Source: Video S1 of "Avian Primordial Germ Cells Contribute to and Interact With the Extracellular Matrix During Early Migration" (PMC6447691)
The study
The authors use gene expression analysis, staining and live imaging of transgenic Japanese quail embryos to study how PGCs relate to the extracellular matrix early in their migration.

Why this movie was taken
It is part of the basic live description, with no blocking treatment. It shows the germinal crescent, an extra-embryonic region, of a stage HH5 embryo. All cells carry H2B-Cerulean (nuclei, blue) and Dendra2 (cell bodies, green); slowly dividing cells such as PGCs are brighter than the surrounding tissue. Injected anti-fibronectin antibody coupled to AlexaFluor 594 marks fibronectin (red). Single panel: confocal projection of 3 optical slices (2.3 µm each), 20x with 2x zoom, seen from the dorsal side. Anterior is up, embryonic tissue lower right, extra-embryonic tissue upper left. Scale bar 25 µm. The caption gives 1.5 min intervals and 26 min in total, which does not match the file's 28 frames, so timing per frame is uncertain; no clock is printed.

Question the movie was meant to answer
How do PGCs, the surrounding tissue and the fibronectin matrix behave over time, and how are they placed relative to each other?

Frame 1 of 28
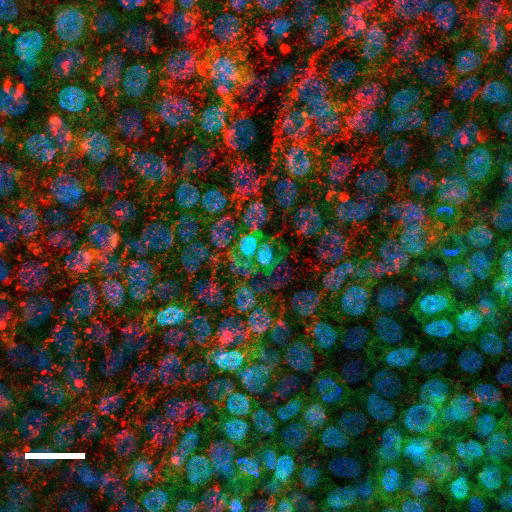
The germinal crescent is where avian primordial germ cells (PGCs) gather before they enter the blood vessels. In birds, PGCs inherit maternal germ plasm, leave the epiblast, and are found near the epiblast–hypoblast interface, where fibronectin lines the epiblast's basement membrane. How they reach the crescent is less settled: they could crawl on matrix, or be carried forward as the surrounding tissue and its matrix move. Filming nuclei, cell bodies and fibronectin together lets cell movement be compared with movement of the surroundings.

At the start, two closely apposed cells near the centre retain far more Dendra2 and H2B-Cerulean than their neighbours, as expected of slowly dividing cells, so they are probably PGCs. Short, blunt protrusions at the pair's margin suggest motility, but one frame cannot show it. Other bright cells toward the embryo are harder to assign, because the tissue there is generally brighter. The somatic cells are closely packed and cycling: near the embryonic side, a few carry condensed, bar-like chromatin typical of mitosis.

Fibronectin is patchy, with puncta, aggregates and strands concentrated in the extra-embryonic and anterior tissue and sparse toward the embryo. The pair sits amid this matrix, just posterior to a fibronectin-poor gap bordered by dense fibronectin.

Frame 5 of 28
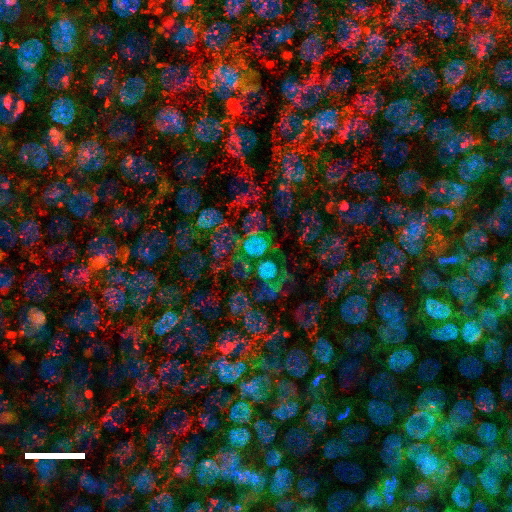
The two probable PGCs change position relative to each other, so at least part of their movement is their own. Their nuclei move from about 8 to 11 µm apart, and the posterior cell stretches away from its partner while the two bodies still touch. Neighbouring nuclei and fibronectin aggregates shift posteriorly together by about 3 µm. Against that background, the anterior PGC lags by about 3 µm, the posterior one moves about 3 µm further back, and both edge 1–2.5 µm toward the embryo. Cortical contraction and changing protrusions probably drive this; the small sideways offset is not yet migration. The common shift of cells and matrix could be tissue flow or specimen drift.

The fibronectin-poor gap persists with its dense borders, so the matrix is carried along more than rebuilt.

Posterior to the pair and toward the embryo, a somatic cell with condensed chromatin goes through anaphase: its sister plates are about 11 µm apart by frame 2 and 18 µm apart now. The bars noted earlier are similarly paired, about 18–20 µm apart, so they are probably separated sister sets rather than independent metaphases.

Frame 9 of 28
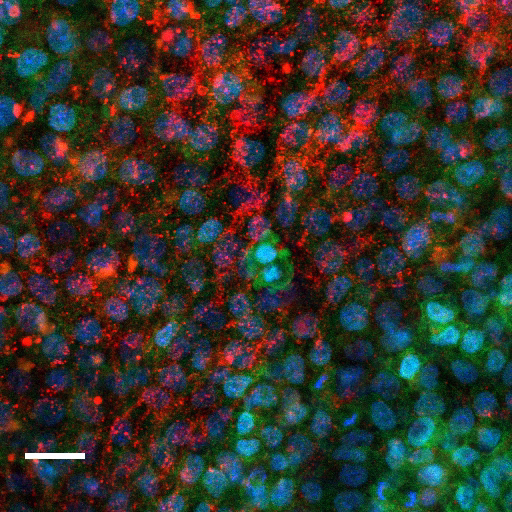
The probable PGCs pull back together, so the earlier stretching was a reversible shape change rather than the start of separation. Their nuclei move briefly further apart, to about 12 µm at frame 6, then close steadily to about 9 µm as the posterior cell rounds up. Meanwhile the anterior cell extends a blunt protrusion anteriorly, beside a fibronectin-flecked somatic cell. It persists, and a second, rounded bulge appears on the cell's embryonic side. Contractile cortex and bleb-like protrusions could produce this, though membrane and actin are not labelled.

Somatic nuclei and fibronectin aggregates again shift posteriorly together, by about 3 µm. Relative to them, the anterior PGC moves a few micrometres toward the embryo and the posterior one slightly forward. The joined outline shifts about 2 µm toward the embryo, a second small step in that direction, so the pair is not carried along perfectly. The fibronectin-poor gap appears narrower as its borders approach, although a focal shift could contribute.

Division continues: the anaphase sister plates spread to about 20 µm, and condensed chromatin in another cell on the embryonic side splits into two sets at frame 8, now about 13 µm apart.

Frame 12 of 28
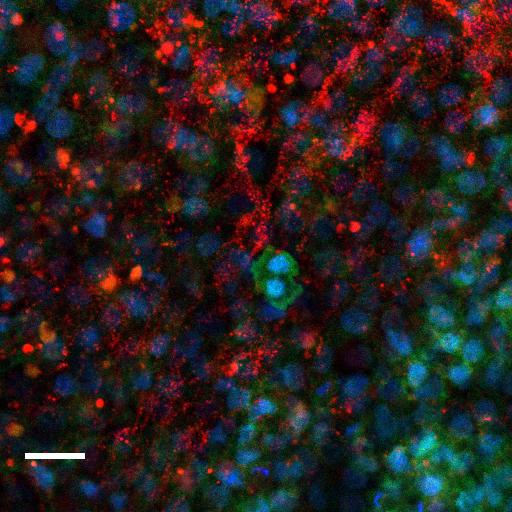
The two probable PGCs now outrun the matrix around them instead of only riding with it. Their nuclei travel about 6–6.5 µm, while nearby fibronectin moves only about 3.5 µm, almost straight posteriorly. The anterior nucleus gains about 4 µm toward the embryo and the posterior one about 2.5 µm posteriorly. Their joined outline also shifts about 3 µm toward the embryo relative to the matrix, with both of its sides moving that way, so this is more than nuclei moving inside cells; with the earlier steps it makes about 7 µm. The anterior protrusion shortens into smaller points, while the posterior cell pushes a broad, angular extension in the same embryonic direction. Slow crawling would fit, but a push from neighbours at another depth is possible.

A dense fibronectin strand now reaches the pair's anterior edge, close enough for contact, but traction on it is not shown. Somatic nuclei and their overlying fibronectin puncta fade much more visibly than the PGCs, probably because the optical plane changed. The fibronectin-poor gap now looks like a pocket around a dim nucleus, so its earlier narrowing is not reliable evidence of closure.

Near the embryo, the second dividing cell's sister chromatin sets separate from about 13 to 18 µm, consistent with late anaphase.

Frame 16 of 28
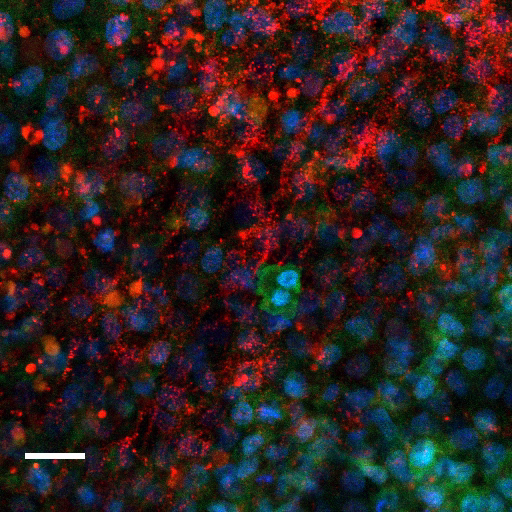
The probable PGCs stop gaining ground on the matrix and reshape in place while riding with the tissue. The pair's length swings between about 24 and 27 µm and ends near 24–25 µm, as the anterior protrusion points and the posterior cell's extension toward the embryo pull in. The nuclei come slightly closer, from about 10 to 9 µm, and the anterior one shifts to its cell's embryonic side, leaving cytoplasm on the other. Contractile cortex probably drives this, but nuclear displacement alone is not crawling.

Surrounding nuclei and fibronectin aggregates move roughly 4–5 µm, mainly posteriorly, and the pair's outline matches them to within about 1 µm. Relative to them, the anterior PGC nucleus moves about 2.5 µm toward the embryo and slightly further posteriorly, and the posterior one barely departs from the flow. The pair therefore keeps its earlier offset toward the embryo without enlarging it.

The fibronectin strand still meets the pair's anterior edge as both move, consistent with attachment or with shared transport. Strands bordering the pocket become clearer midway and then dim, more likely a focal shift than matrix assembly and loss.

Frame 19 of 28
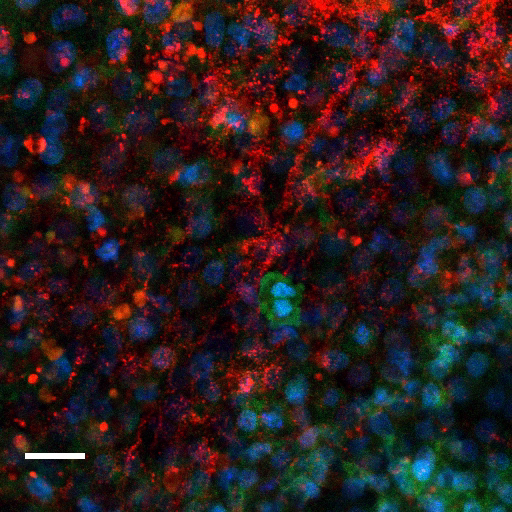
The anterior probable PGC probes forward along the fibronectin strand and then withdraws, while the pair as a whole keeps riding with the tissue. Its anterior edge first sharpens to a point and holds position while the matrix beside it slides a few micrometres posteriorly, so the tip gains ground on the strand and the pair lengthens from about 25 to 28–29 µm at frame 18. The tip then pulls back about 4 µm and rounds off. A brief protrusion followed by cortical contraction would explain this; a grip on fibronectin is possible, but any hold produced no lasting advance.

The anterior nucleus swings 4–5 µm toward the extra-embryonic side relative to its surroundings, mostly inside the cell: the pair's outline gives back only about 1.5 µm of its earlier gain toward the embryo. The posterior nucleus moves almost exactly with neighbouring nuclei and aggregates (about 4 µm, mainly posteriorly), and the two nuclei now lie only about 7 µm apart.

The fibronectin strands still converge on the pair around the same pocket, with no clear remodelling. On the pair's embryonic side, a somatic nucleus that looked like interphase two frames ago has condensed into a compact bright clump, so a new mitosis is starting.

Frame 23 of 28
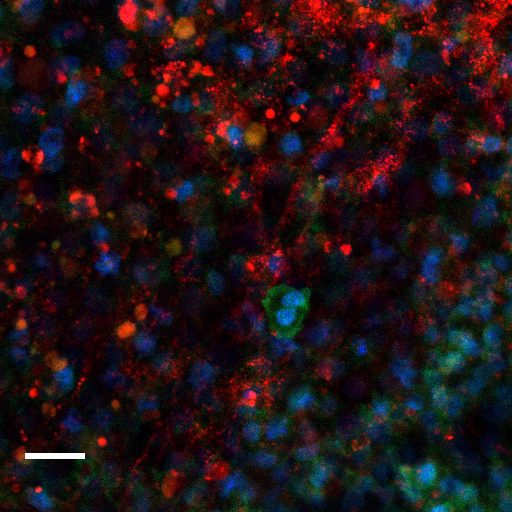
The two probable PGCs pivot around each other, which changes the pair's internal arrangement without moving it away from its neighbourhood. The nuclei first crowd to about 6.5 µm apart as the cells round up. The anterior nucleus then shifts toward the embryo, nearly 6 µm over the interval or about 4 µm relative to the matrix, leaving them obliquely stacked about 7.5 µm apart, and short points reappear at the pair's flanks. Cortical tension and renewed local protrusion probably drive this. The joined outline moves sideways by less than 1 µm against the matrix, so this swing is jostling inside the pair rather than directed migration.

Neighbouring nuclei and aggregates travel about 4.5–6 µm posteriorly, and the PGC nuclei about 3.5 µm, so they lag only slightly.

Fine fibronectin strands fade together with many somatic nuclei by the end. The whole field has dimmed and recovered about every six frames, and the PGCs dim in step, so this is a rhythmic imaging change, probably of focus, rather than matrix loss. Contact with the strand cannot be judged now.

In the dividing cell on the embryonic side, the condensed chromatin gathers into a smaller, denser body, as expected when chromosomes congress in prometaphase.

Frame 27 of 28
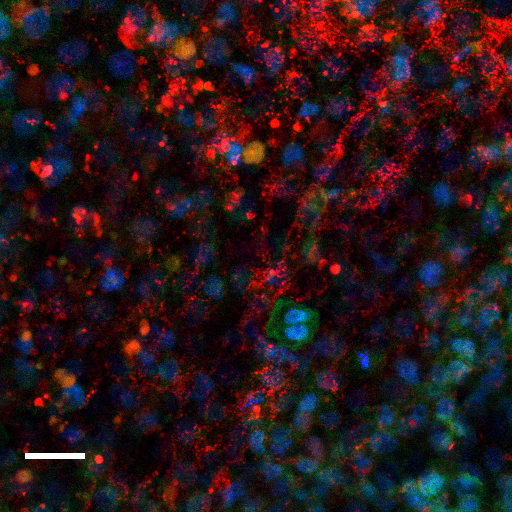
The two probable PGCs finish their pivot and line up along the anterior–posterior axis, while their joined bodies travel with the tissue. The pair's outline moves about 6 µm, mainly posteriorly, close to the 5–6 µm of nearby somatic nuclei and fibronectin. The PGC nuclei move further, about 7–8.5 µm, and settle roughly 7 µm apart, so part of their displacement is inside the cells, not crawling. The pointed flanks blunt and the pair becomes squarer, probably through cortical contraction.

Fine fibronectin and many somatic nuclei sharpen again together. This reversal supports the earlier reading of a focal change rather than matrix loss. Strands still border the pocket and converge just anterior to the pair, with puncta along its extra-embryonic flank. Matrix and PGCs therefore keep their neighbourhood, though adhesion is unproven. Along the pocket's embryonic border, a dim Dendra2-positive cell edged with signal from the fibronectin channel becomes clearer, probably through the same change of focus.

On the pair's embryonic side, the dividing somatic cell now aligns its chromatin into a plate about 5–8 µm long and 3 µm wide from frame 24. The plate holds through frame 27 without splitting, so the cell has probably reached metaphase and not yet anaphase.

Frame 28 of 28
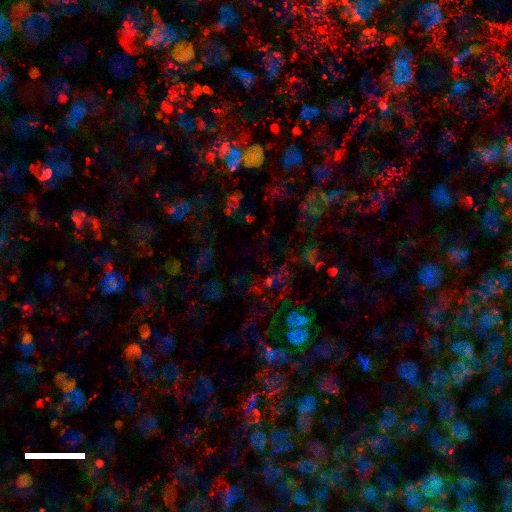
The probable PGCs resume protrusive activity but still move with their surroundings. Their nuclei shift about 1–2 µm posteriorly, matching nearby somatic nuclei and fibronectin aggregates, and stay about 6–7 µm apart. The pair's anterior tip holds its place while its rear moves back about 2 µm, and a notch and small points appear on the embryonic flank, so the squarer shape was only a pause. Local protrusion and cortical contraction probably drive this.

Fine fibronectin and some somatic nuclei dim together again, while large aggregates persist, which fits another focal change. The chromatin plate on the embryonic side looks more angular but still has not split, so that cell probably remains in metaphase.

Over the whole movie, tissue, matrix and PGCs share most of their displacement, as expected if the pair is largely carried. The shared motion is not pure drift: fibronectin moves about 33 µm posteriorly in the anterior tissue but only 28 µm further back, so the tissue itself shortens. The pair also ends about 6 µm nearer the embryo than the matrix it started beside, nearly all gained by frame 12. Slow crawling or shear between layers could explain that offset.

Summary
Avian PGCs carry maternal germ plasm and gather in the germinal crescent before entering blood vessels. Here two joined, probable PGCs, bright because they divide slowly, travelled about 36 µm, mainly posteriorly, alongside somatic nuclei and fibronectin. Timing is uncertain: 26 min by the stated total, or about 40 min at 1.5 min intervals, giving roughly 0.9–1.4 µm/min.

The pair repeatedly changed shape. It stretched by frame 5 (4–6 min) and regrouped by frame 9 (8–12 min). Until frame 12 it also gained ground toward the embryo, then reshaped in place. Its anterior tip probed along a fibronectin strand up to frame 18 and withdrew by frame 19. The nuclei pivoted around each other between frames 19 and 27 (17–39 min), and small protrusions returned in frame 28. Cortical contraction and local protrusion probably drove this.

Three somatic cells on the embryonic side showed separating sister chromatin early, and a fourth condensed its chromatin at frame 19 and held a metaphase-like plate from frame 24. Fibronectin strands kept converging just anterior to the pair. The whole field, PGCs included, dimmed and recovered about every six frames, probably through focus, on top of a steady loss of Dendra2 signal that fits bleaching. Neither shows matrix loss.

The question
The movie answers partly. Cells and matrix share most of their motion: near the pair, fibronectin moves about 29 µm posteriorly and somatic nuclei about 28–30 µm, against 31–33 µm for the PGC nuclei. Fibronectin moves about 33 µm in the anterior tissue but 28 µm in the posterior tissue, so real tissue shortening accompanies any drift.

The coupling is not complete. Fibronectin also shifts about 10 µm toward the embryo near the pair, somewhat more than somatic nuclei (about 6 µm), so matrix and cells may slide past each other. The pair's outline ends a further 6 µm toward the embryo relative to the fibronectin, nearly all gained by frame 12. Slow crawling or shear between layers could explain this; the later nuclear swings are internal. Both cell-autonomous and convective tissue motion are recognised in avian gastrulation [PMC3365023].

The pair stays beside fibronectin strands (clearest in frames 9 and 16), but thin projections and focal changes leave depth and adhesion unresolved. One unconfirmed pair, without blocking treatment or a fixed landmark, cannot prove either passive carriage or active migration.

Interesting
1. The pair never separates, and later appears as one outline containing two nuclei. These could be adhering sisters, cells joined by a cytoplasmic bridge, or one binucleate cell. In another, untreated embryo from the same paper (Video S7), similarly bright cells also sit in touching chains and clusters, so adhesion is plausible. Persistent association is clear; its cause is uncertain. A membrane label and photoconversion of Dendra2 on one side would test cytoplasmic sharing, and a germ-cell marker would confirm identity.

2. Round bodies about 9 µm across carry signal in both the Dendra2 and fibronectin channels; one can be followed from about frame 5, and similar bodies appear in Video S7. Its signal in the Dendra2 channel ends higher than at mid-movie, while PGC and tissue Dendra2 fall. That favours an autofluorescent, perhaps yolk-rich, cell over Dendra2, although coming into focus could also brighten it. Cells that took up antibody, or photoconverted Dendra2, remain possible. Uninjected and non-transgenic controls, spectral imaging and deeper stacks would distinguish these.

3. By frame 9, three somatic divisions on the embryonic side have sister chromatin sets about 13–22 µm apart within the plane. This could help spread the tissue, although the field as a whole shortens along the anterior–posterior axis. Division is fairly certain, but any mechanical role is speculative. Mapping division orientation and tissue strain across embryos, then blocking division, would test it.

